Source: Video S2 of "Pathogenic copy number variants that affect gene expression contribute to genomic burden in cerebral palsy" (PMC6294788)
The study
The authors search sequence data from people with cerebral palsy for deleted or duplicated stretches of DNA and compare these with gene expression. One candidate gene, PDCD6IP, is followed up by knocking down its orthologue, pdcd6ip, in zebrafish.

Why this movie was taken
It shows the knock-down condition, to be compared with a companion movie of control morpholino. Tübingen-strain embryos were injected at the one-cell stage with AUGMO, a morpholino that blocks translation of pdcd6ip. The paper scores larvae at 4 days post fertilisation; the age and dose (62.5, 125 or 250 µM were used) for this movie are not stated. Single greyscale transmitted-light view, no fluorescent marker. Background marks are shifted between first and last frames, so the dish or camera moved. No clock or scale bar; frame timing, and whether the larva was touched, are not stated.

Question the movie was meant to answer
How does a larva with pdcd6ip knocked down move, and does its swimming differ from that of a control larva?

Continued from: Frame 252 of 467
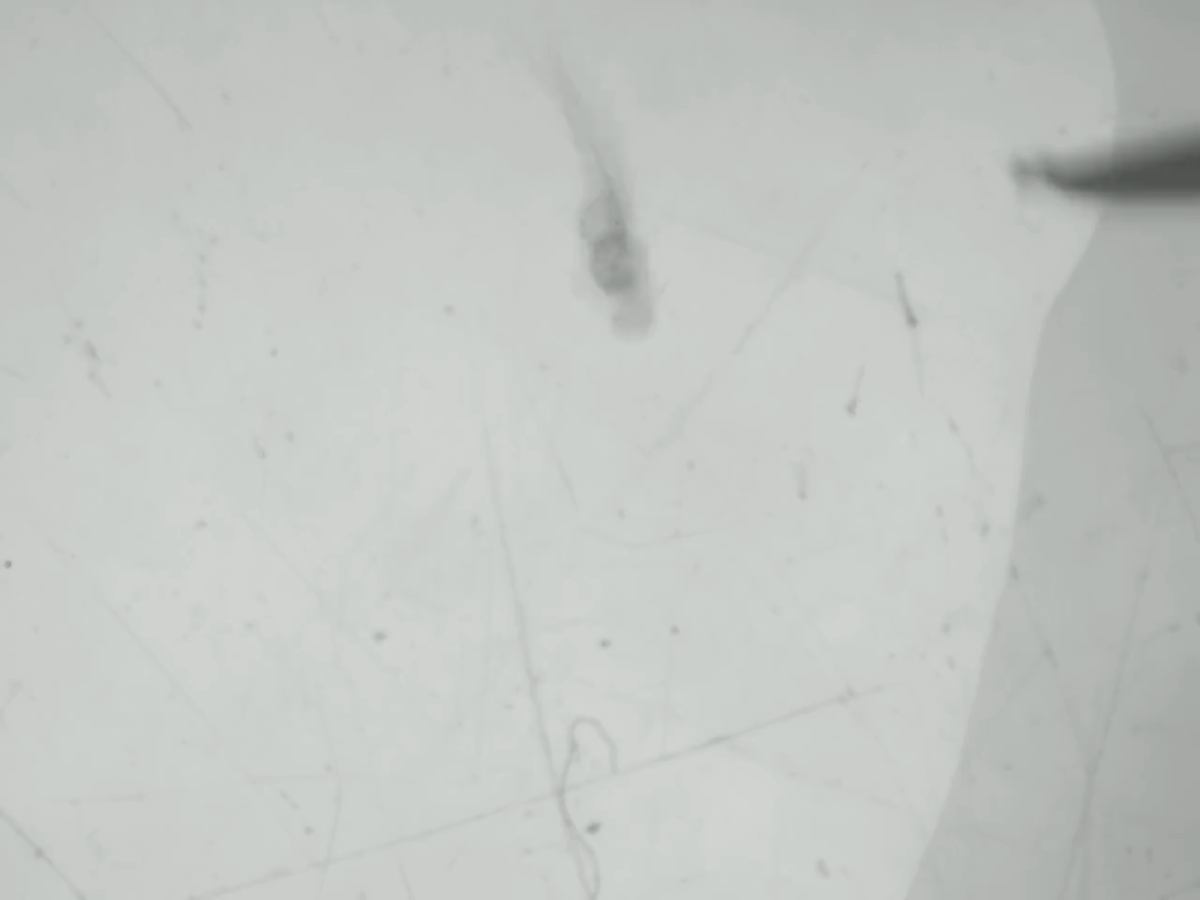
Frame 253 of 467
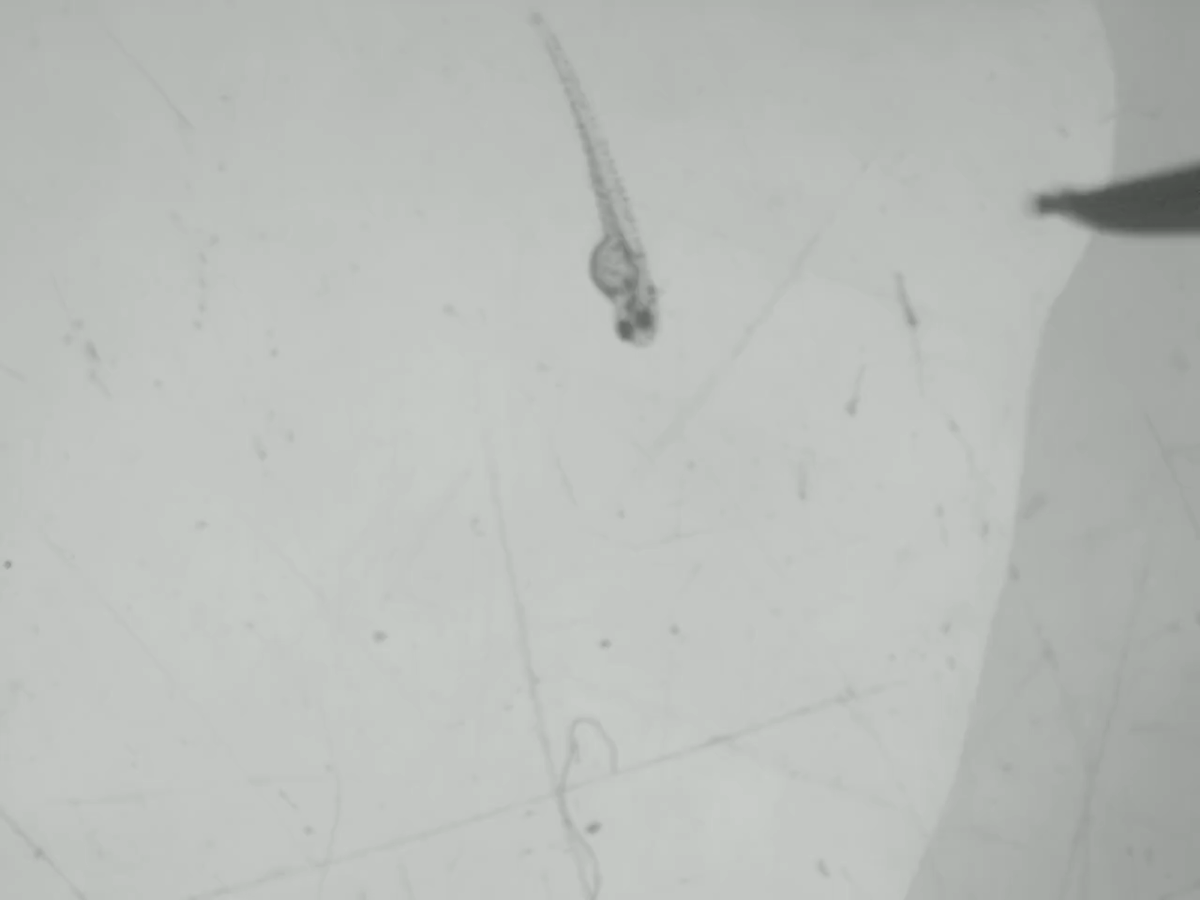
The larva's push has already ended: its trunk muscle relaxes, and the body settles straight and sharp after one brief thrust. The head and yolk, smeared a moment ago, now lie near the leading end of that smear. The whole push therefore carried the animal only about a quarter of a body length, with no clear turn. Such a quick stop is not itself weakness, because water drag halts a small larva almost as soon as the tail stops beating, and the bulging yolk probably adds to that drag.

Both eyes show while the yolk still bulges to one side, so the larva is partly rolled, neither upright nor fully on its side. The trunk is nearly straight at rest, further weakening fixed curvature as the cause of bellyward turning.

The tool tip shifts slightly but stays more than a body length from the head. The larva makes no visible escape bend, and touch responsiveness remains untested here.

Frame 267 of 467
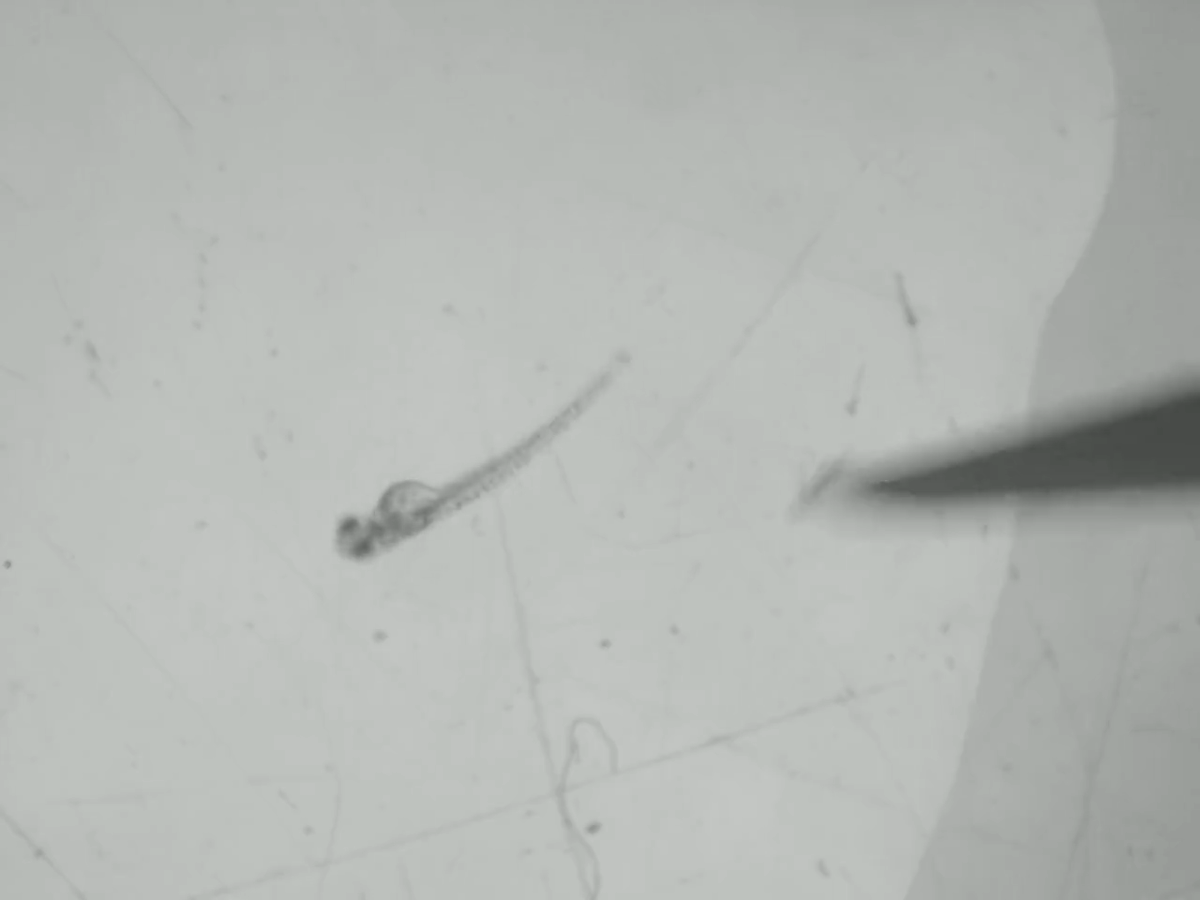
The larva fires one fast turning burst, so its hindbrain and spinal circuits can still recruit trunk muscle for a large, propulsive movement. It rests briefly, then swings about 70° toward its belly and travels about 0.8 of a body length within a few frames, the blurred trunk marking the motion, before stopping just as abruptly.

This adds another bellyward turn, but the tool lay on the opposite side, so the larva also turned away from it. An escape triggered by sight or water flow, which in healthy larvae can be driven by Mauthner and related reticulospinal neurons, would look the same as the standing bias. The tip was still far off and hardly moving, so touch did not cause it.

The tail then curls and smears several times while the head stays fairly clear: weak tail strokes that move the body only about a tenth of its length. The first of these come before the tool closes in from behind, so the approach need not have prompted them. The tail is left curled bellyward. The yolk still bulges to one side, so upright balance has not returned, and the tip remains over half a body length from the tail.

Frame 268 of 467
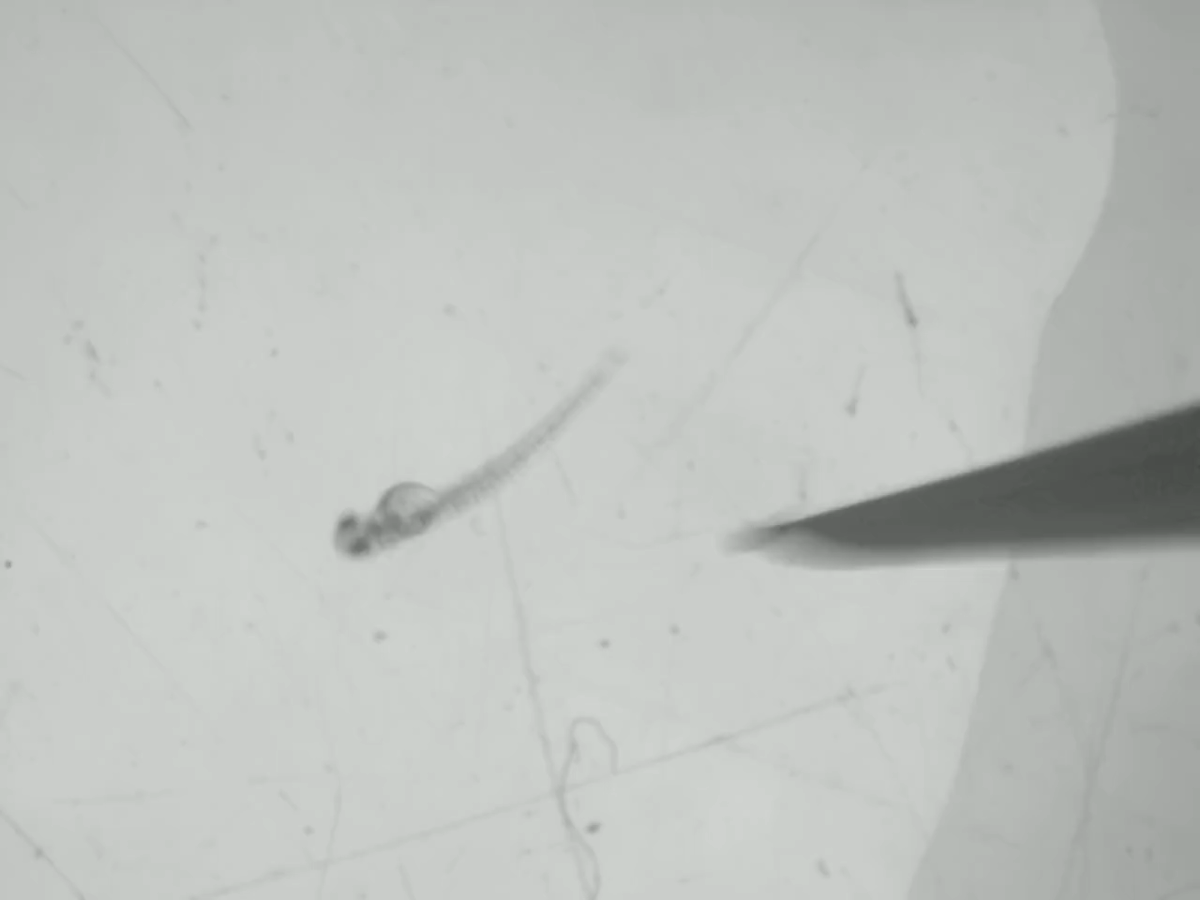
The larva holds its position as the tool closes in, so the approach has not yet triggered a propulsive bend. Its head, yolk and tail shift by only 1-2% of body length, too little to call swimming. The trunk's pigment rows soften while nearby dish marks stay crisp, which could mean a faint muscle twitch, a slight roll, or water pushed by the tool rocking a passive body.

The tail keeps its gentle bellyward curve, and the yolk still bulges to one side, so the larva has not righted itself. The tool advances quickly but remains more than half a body length from the nearest part of the trunk or tail, so no touch has been delivered. The lack of escape here is not evidence of a sensory or motor defect: the looming shape or water flow may be below threshold, or the response may not have had time to appear within one frame.

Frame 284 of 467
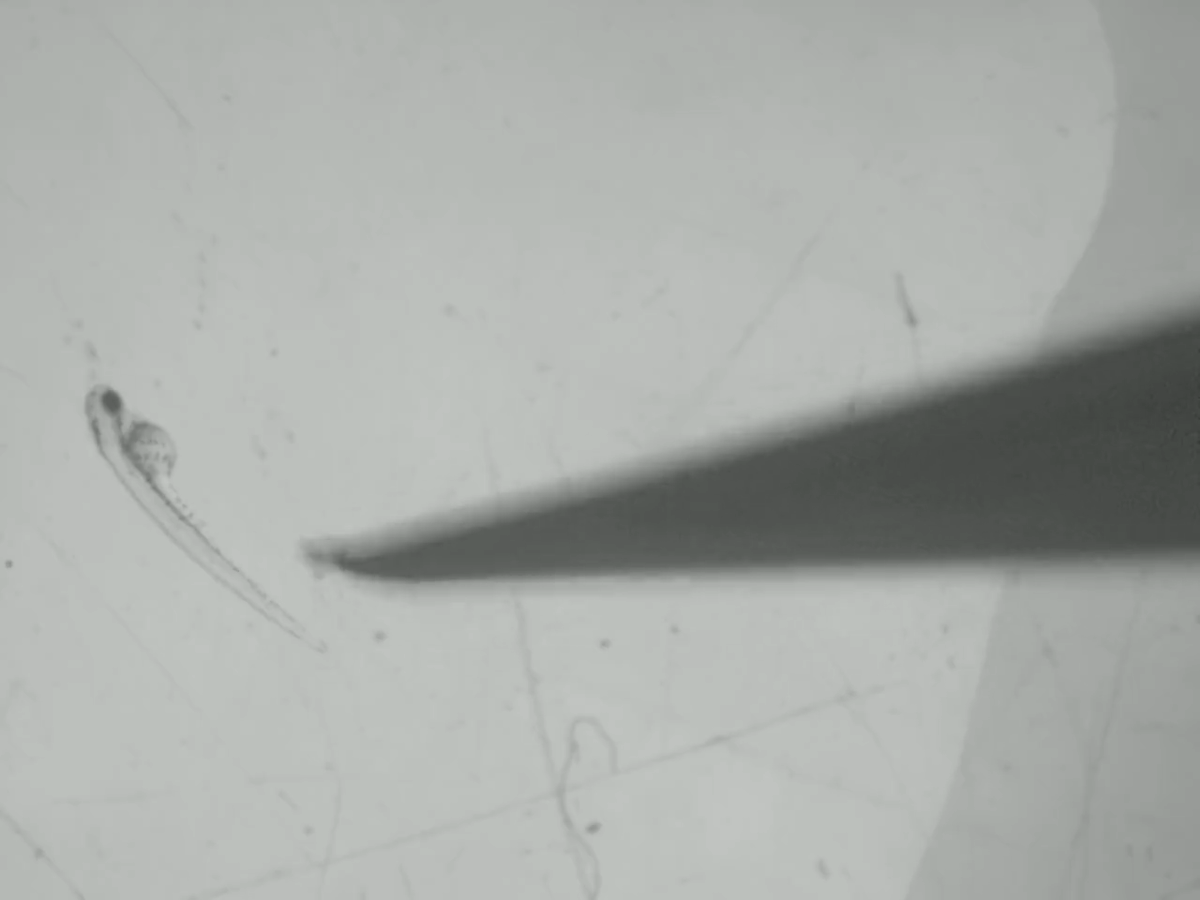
The larva first darts before any visible contact, then responds to an apparent tail touch with a smaller turn, so it probably senses the approaching tool and can also drive its muscles after touch. With the tip still about 0.4 of a body length away, it surges over half a body length and turns about 45°; flow on lateral-line hair cells or vision could trigger this. The tip then reaches the resting tail, where overlap could still be mistaken for contact. The tail and trunk smear, and the animal swings another 35-40° but its yolk moves only about a quarter of a body length. Touch neurons probably recruited the spinal circuits, although a push by the tool could contribute.

Healthy older larvae often swim farther after a tail touch, but age, stimulus strength and a matched control are needed to call this weak. Both turns are bellyward, the second toward the tool's side, supporting a standing bias over pure avoidance. At rest it lies on its side, sharply bowed into view, so mild fixed curvature remains plausible.

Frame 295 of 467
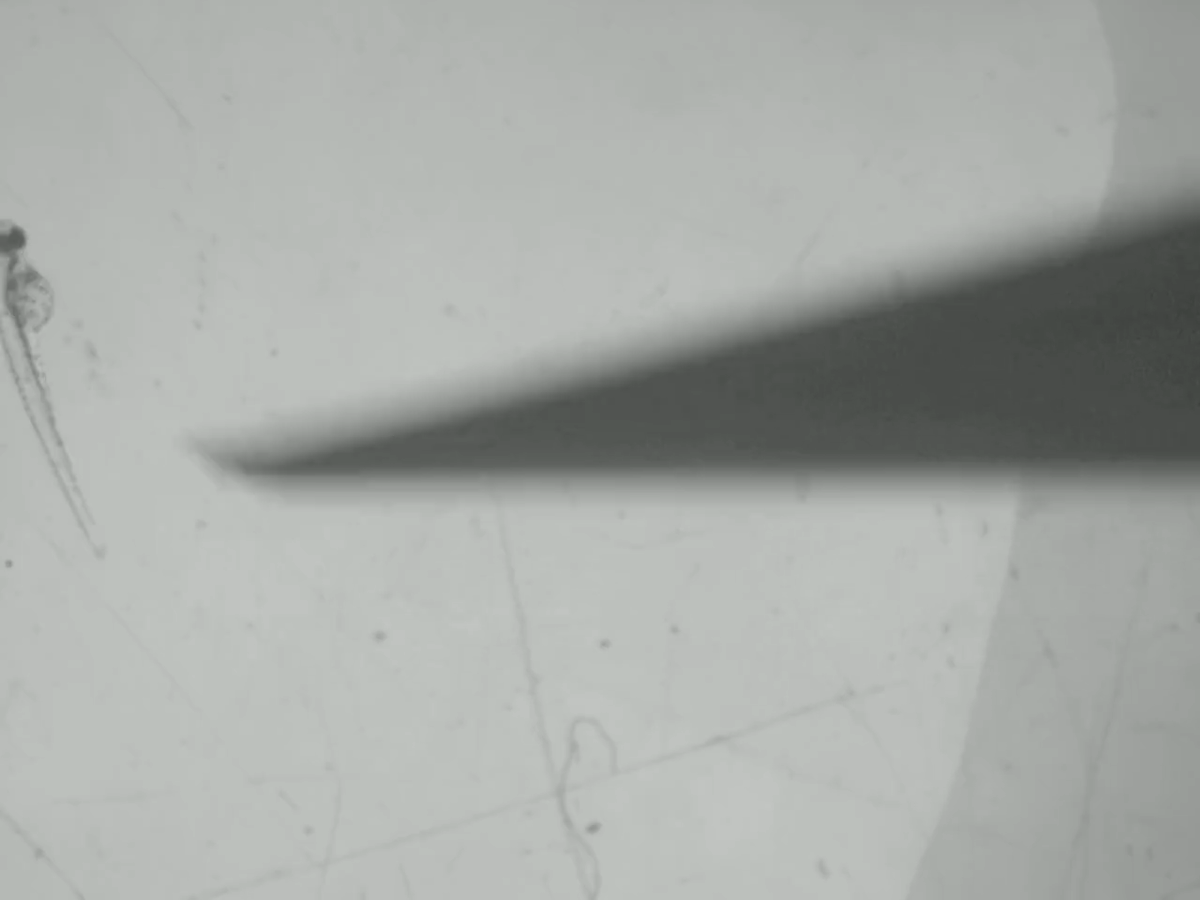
The larva answers what looks like a second tail touch with a forward burst, better evidence than before that sensory neurons in the tail can recruit the spinal swimming circuit. While the tool closes in, the animal shifts only about 5% of its length. Once the tip reaches or overlaps the tail, the whole body blurs and the yolk travels roughly half a body length headward. The body goes much farther than the tool does, so a passive push cannot explain most of it. In larvae generally, Rohon-Beard or trigeminal touch cells would start such a response, with Rohon-Beard cells serving the tail.

The close approach without a dart weakens my claim that the larva reliably senses the tool at a distance. The burst ends quickly, and the larva is nearly still again as the tool lifts away. It has turned about 25° bellyward, again toward the tool's side, but part of this is the trunk straightening from its bow, which again argues against strong fixed curvature. The yolk still bulges to one side, so it has not righted itself.

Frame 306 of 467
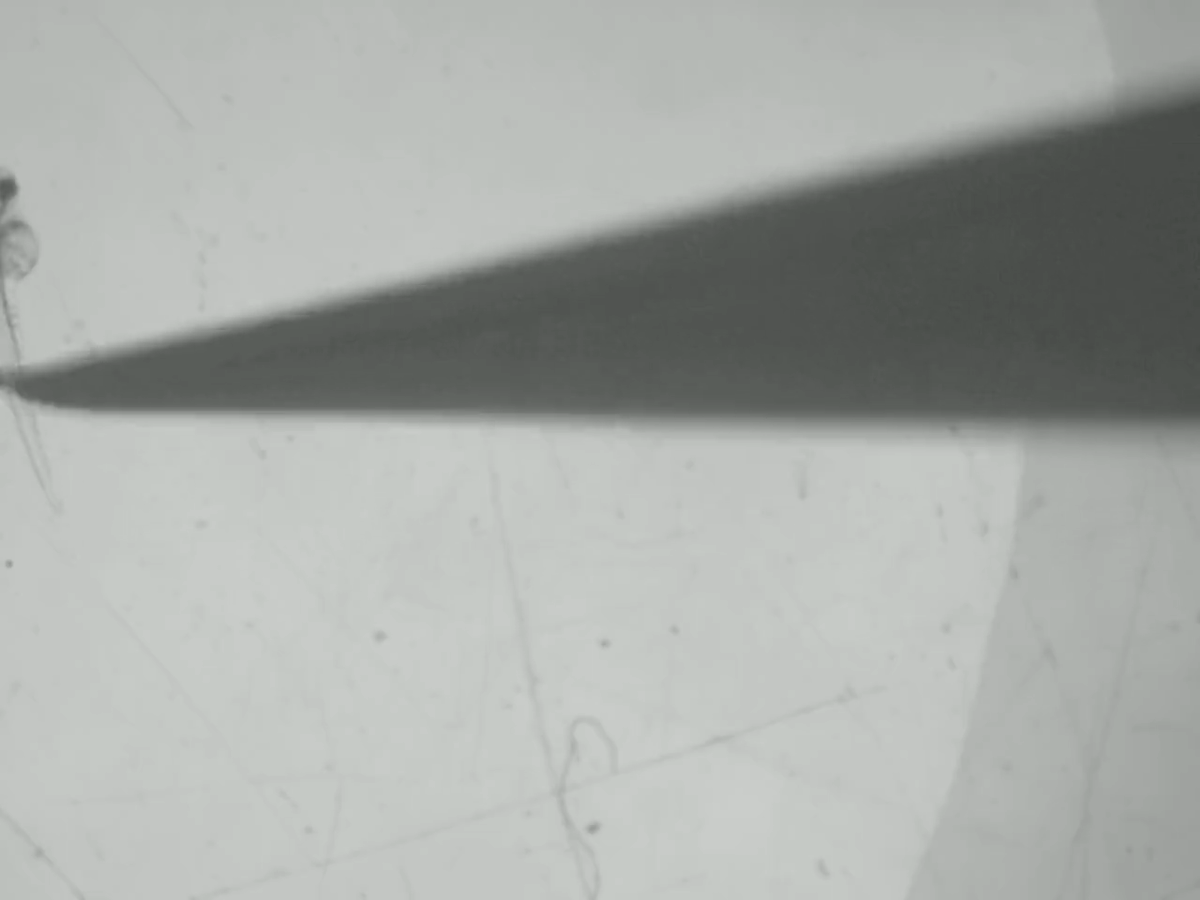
The larva lets the tool sit over its tail for several frames without moving, then answers with one short push, so the touch-to-muscle path works but gives only a brief response this time. The body smears, travels about 15% of its length headward and stops within a few frames. The tool is not advancing with it as the push starts, which favours the larva's own trunk muscle over being shoved. When the tip then crosses the mid-trunk, no further movement follows.

The delay may mean the tool was above the skin until just before the push, since overlap in this view does not prove contact. That makes me less sure of the two earlier apparent touches. If contact was real, habituation of the touch pathway, which can develop quickly in zebrafish larvae (PMC6449028), muscle fatigue or weak motor drive could each explain the smaller response. The heading shifts only slightly bellyward, and the yolk still bulges to one side, so the larva has not righted itself.

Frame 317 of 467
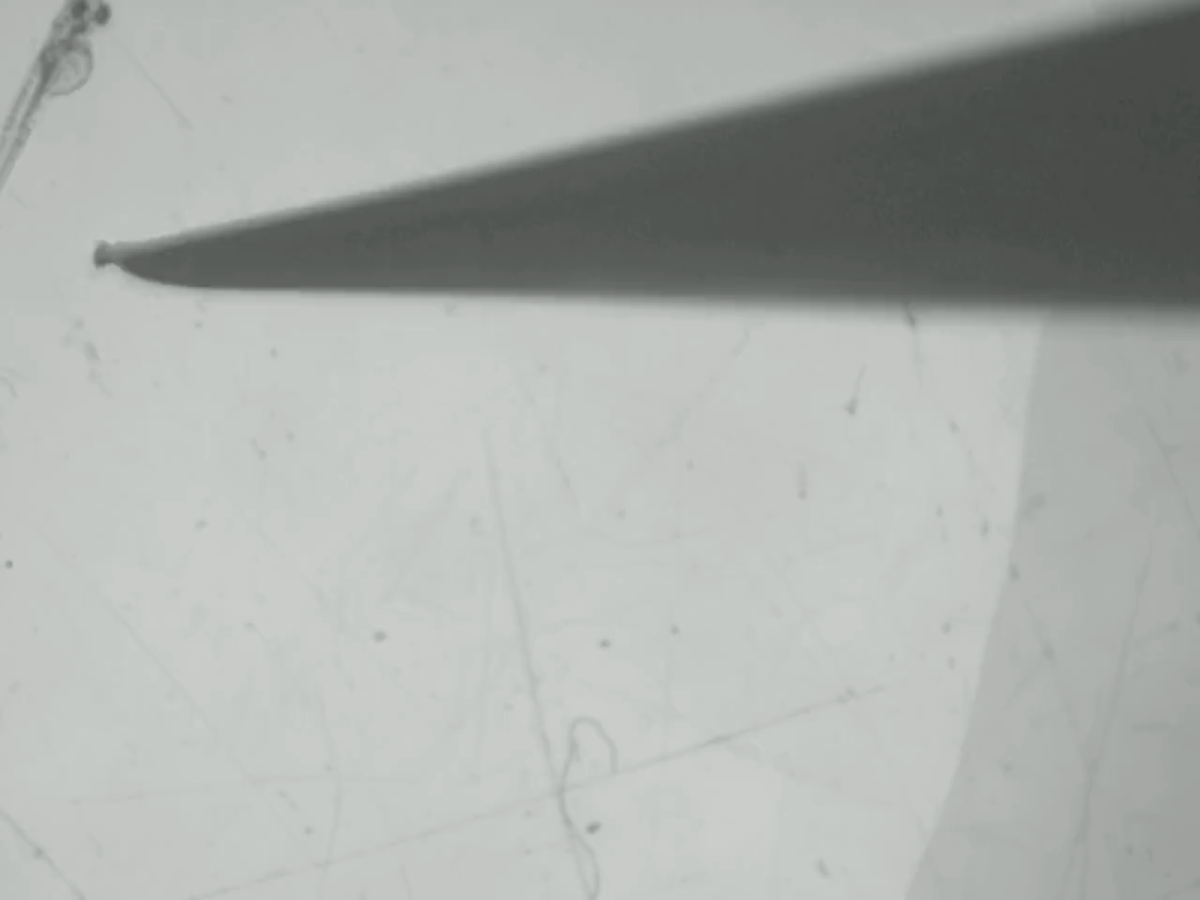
The larva answers a renewed touch to its trunk with a fast turning burst, so trunk sensory neurons can probably still recruit the spinal circuit and muscle. The tool first lies across the mid-trunk and then backs off; only as it backs off does the animal creep headward, by about a tenth of a body length, with the trunk and tail softly smeared. It then sits still while the tip returns to the trunk behind the yolk for two or three frames, before the body blurs, partly out of view. It reappears sharp, with the yolk about 0.4 of a body length further headward and the heading turned 35° or so bellyward. A sideways push behind the yolk could help rotate the head toward the tool, but not drive this much forward travel.

The stronger response makes lasting fatigue or habituation less likely as the reason for the previous short push; poor contact fits better. The effort is again single and brief, with almost no movement afterwards. Another bellyward turn, toward the tool's side, supports the standing bias. Both eyes show while the yolk bulges to one side, so the larva is partly rolled, without upright balance.

